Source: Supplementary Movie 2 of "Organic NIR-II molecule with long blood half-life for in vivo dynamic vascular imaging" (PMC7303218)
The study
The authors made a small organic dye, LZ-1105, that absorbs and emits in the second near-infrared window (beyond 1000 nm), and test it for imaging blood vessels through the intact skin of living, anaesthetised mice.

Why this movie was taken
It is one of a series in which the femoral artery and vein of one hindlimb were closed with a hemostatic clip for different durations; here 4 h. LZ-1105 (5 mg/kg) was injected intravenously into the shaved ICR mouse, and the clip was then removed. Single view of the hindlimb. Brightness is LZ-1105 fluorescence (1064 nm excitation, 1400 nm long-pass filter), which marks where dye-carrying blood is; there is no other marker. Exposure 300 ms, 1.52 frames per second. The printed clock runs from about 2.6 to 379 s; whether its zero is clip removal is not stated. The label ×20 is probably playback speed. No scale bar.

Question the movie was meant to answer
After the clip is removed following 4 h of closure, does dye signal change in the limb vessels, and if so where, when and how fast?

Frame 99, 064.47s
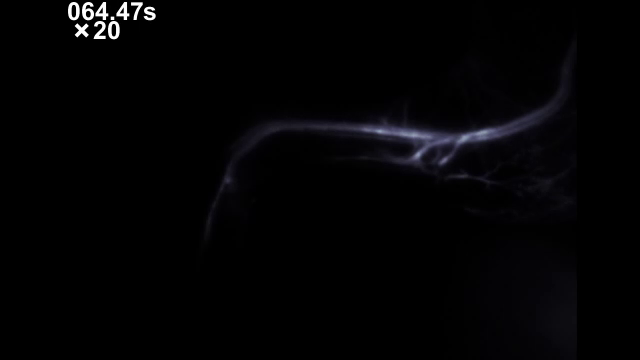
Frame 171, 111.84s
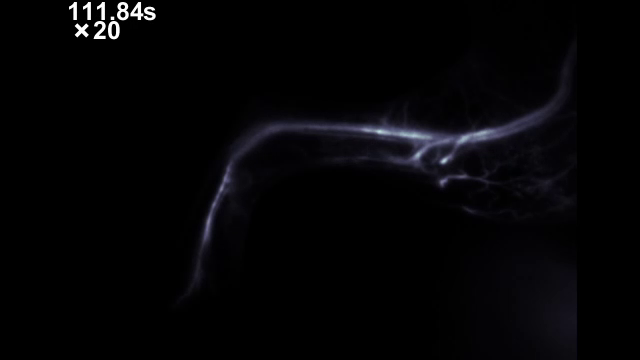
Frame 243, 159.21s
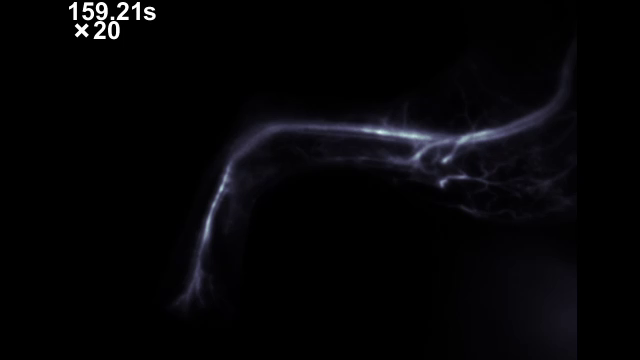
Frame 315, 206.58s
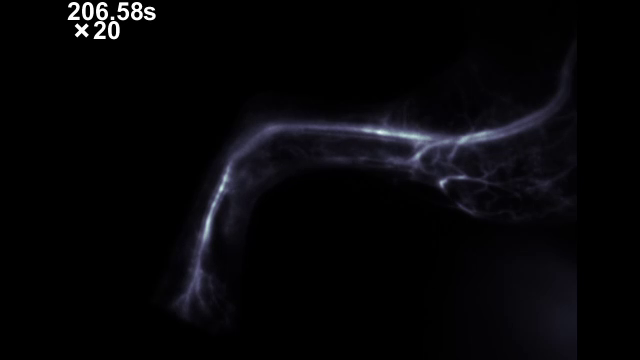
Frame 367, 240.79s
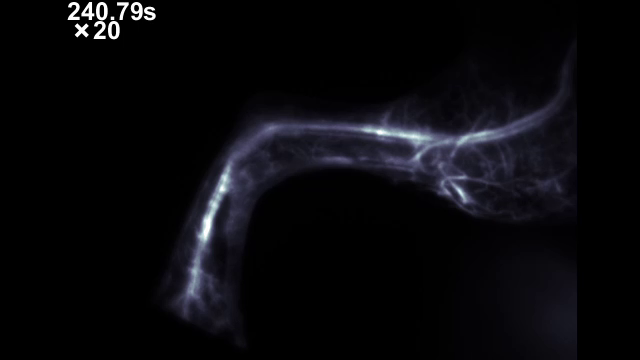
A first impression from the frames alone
A venous tributary may first fill backward to a closed valve, then clear, then refill in the draining direction. Seen: LZ-1105 fills this branch from the trunk by about 56-88 s. It stops at a sharp, bright, stationary end for about a minute, while other branches keep extending. The end fades from about 147 s and is gone by about 180-196 s. From about 241 s dye reappears at that same end, now from the knee side through a thin waist, and spreads toward the trunk. The refilled end is widest right beside the waist and tapers toward the trunk, and the waist persists to the end. Known: venous valves stop reflux, and the vein bulges into a sinus on the heart side of the leaflets. Inference: labelled venous blood from the body refluxed through the reopened femoral vein and stopped at a closed valve. Undyed blood then drained through and cleared it, and dyed venous blood followed. This would explain the fixed end, the waist and the bulge together, which the notes' pooling or spasm does not. It would also mean that part of the early trunk signal is backward-filled vein. The clearing would time the first forward drainage at about 147-180 s, before the tissue brightens.

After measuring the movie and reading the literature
Leg vessel fills backward, clears, then refills forward
In one mouse, after a 4-hour clamp on the leg vessels was released, one side branch took up dyed blood from the main vessel, stopped at a blunt end for over a minute, lost its dye from that end, and then refilled from the limb side, which is how a vein with a closed one-way valve could behave, although no valve was seen.

First, what is missing. The full sequence described here occurs in one branch of one mouse, and in none of the three other movies opened. No test of vessel identity, leaflets or flow direction can be run on dye images alone. One test that could be run came out against the reading: the stem between the cleared pocket and the trunk never dims (57-59 levels throughout), so drainage of undyed blood through to the trunk is not shown.

What is seen is solid. After the 4 h clip, dye enters this short branch near the knee from the trunk and reaches a blunt end at about 65-75 s. The end overshoots by about 3 px, then holds within half a pixel from 100 to 152 s. Dye is then lost from the blind end toward the trunk, with half-clear times of 154, 162, 173 and 182 s at successive 4 px steps. The vessel keeps its width as it fades, the limb as a whole is brightening, and drift is at most 0.3 px. No other part of the limb loses nearly as much signal before 235 s. From about 230 to 255 s dye returns along the same axis in the opposite direction, through a waist that persists to the end. This follows the straight limb vessel (210 s) and tissue (216 s), so it belongs to the drainage phase.

The simplest reading, inferred, is a vein that first filled backward (about 70%), most likely stopped by a closed valve (about 50%). That would explain the fixed end, the recoil, the waist and the bulge on its heart side together. Mouse femoral veins and other peripheral veins do carry valves. But the bulge is saturated, and a nearby hook also stalls for about 100 s, so opposing pressure or clot could stop dye without a valve. An artery closing by spasm is less likely: width is constant and the late vessel lies on the same axis within about 1 px.

Both parallel lines of the trunk fill away from the body, but the cues for which is the vein conflict, so backward filling of the trunk vein is possible rather than shown.

At 8 h a different branch fills to an almost fixed blind end but never clears. At 1 h I saw no early blind branch. At 12 h the limb does not reperfuse.

In the passages and figures examined the paper tracks only the main front; the images of Supplementary Figs. 43, 45 and 46 were not viewed. Valves stopping reflux are textbook physiology, so this is a new case of a known kind, useful as a caution that some of this movie's 'reperfusion front' may be venous reflux.

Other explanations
(a) Backward-filled vein stopped by opposing pressure, stasis or soft clot rather than a valve, about 20%. For: a counter-column of undyed blood gives a blunt end; the 8 h fork end is also nearly fixed and a nearby hook stalls too; the uncleared stem suggests little through-flow. Against: the edge holds within 0.5 px for about 50 s, and the permanent waist is next to it.
(b) Artery filled to a spasm or plug, with its companion vein filling later over it, about 20%. For: arterial spasm after clipping is plausible and vessel identity is unproven. Against: early and late axes coincide within about 1 px and width does not narrow during the fade; an artery open to a steady trunk (160-164 levels) should not lose dye from its far end.
(c) Compression, crossing vessel or depth change causing the waist, about 10% as explanation of the waist alone. A vessel does cross near u=52. Does not explain fill, clearing and refill.
(d) Artefact (drift, gain, bleaching, splice), <3%. Drift <=0.3 px, no zero-difference frames, no other region falls comparably.

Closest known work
Nearest opened: PMC5551565 (opened by keyword): mouse venous valves imaged by whole mount; a valve most consistently develops in the proximal femoral vein, with a sinus, and valves also occur in other veins such as the superficial caudal epigastric. Same: valve and sinus exist in mouse hindlimb veins. Differs: fixed tissue, no dye reflux or reperfusion. Left as new: only the timed fill-stop-clear-refill sequence through skin in one branch.
PMC12925454 (abstract only): near-infrared dye used to assess superficial venous reflux in human legs. Same: dye imaging of reflux. Differs: human, chronic disease, dye infused into the saphenous vein.
PMC9649502 (abstract only): backward flow in human thoracic veins and its relation to valves in cadavers. Same: backward flow versus valves. Differs: site, ex vivo.
PMC7303218 (source, passages read) shows the movie without this reading. Searches for NIR-II hindlimb and venous valve imaging found no report of this sequence; they cover openly licensed papers' titles and abstracts only.

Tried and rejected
Checked duplicate frames and jumps, drift, mean brightness and saturated-pixel count during clearing: none explains the fade. Tested spasm by cross-branch width: no narrowing. Searched the limb for similar transient drops: only this branch in 4 h is strong. The same metric in 8 h flags many regions and in 1 h the main vessel; frame jumps in those movies (1 h about frames 55-64; 8 h early frames and 1046) may confound it, so I did not use it as evidence of repetition. The 8 h display also steps up near 270 s. Tried to identify artery and vein from trunk line timing: inconclusive and the two cues conflict. Looked for stem washout to confirm through-flow: not found, against the reading. Refill times at u=48-56 are contaminated by a crossing vessel.

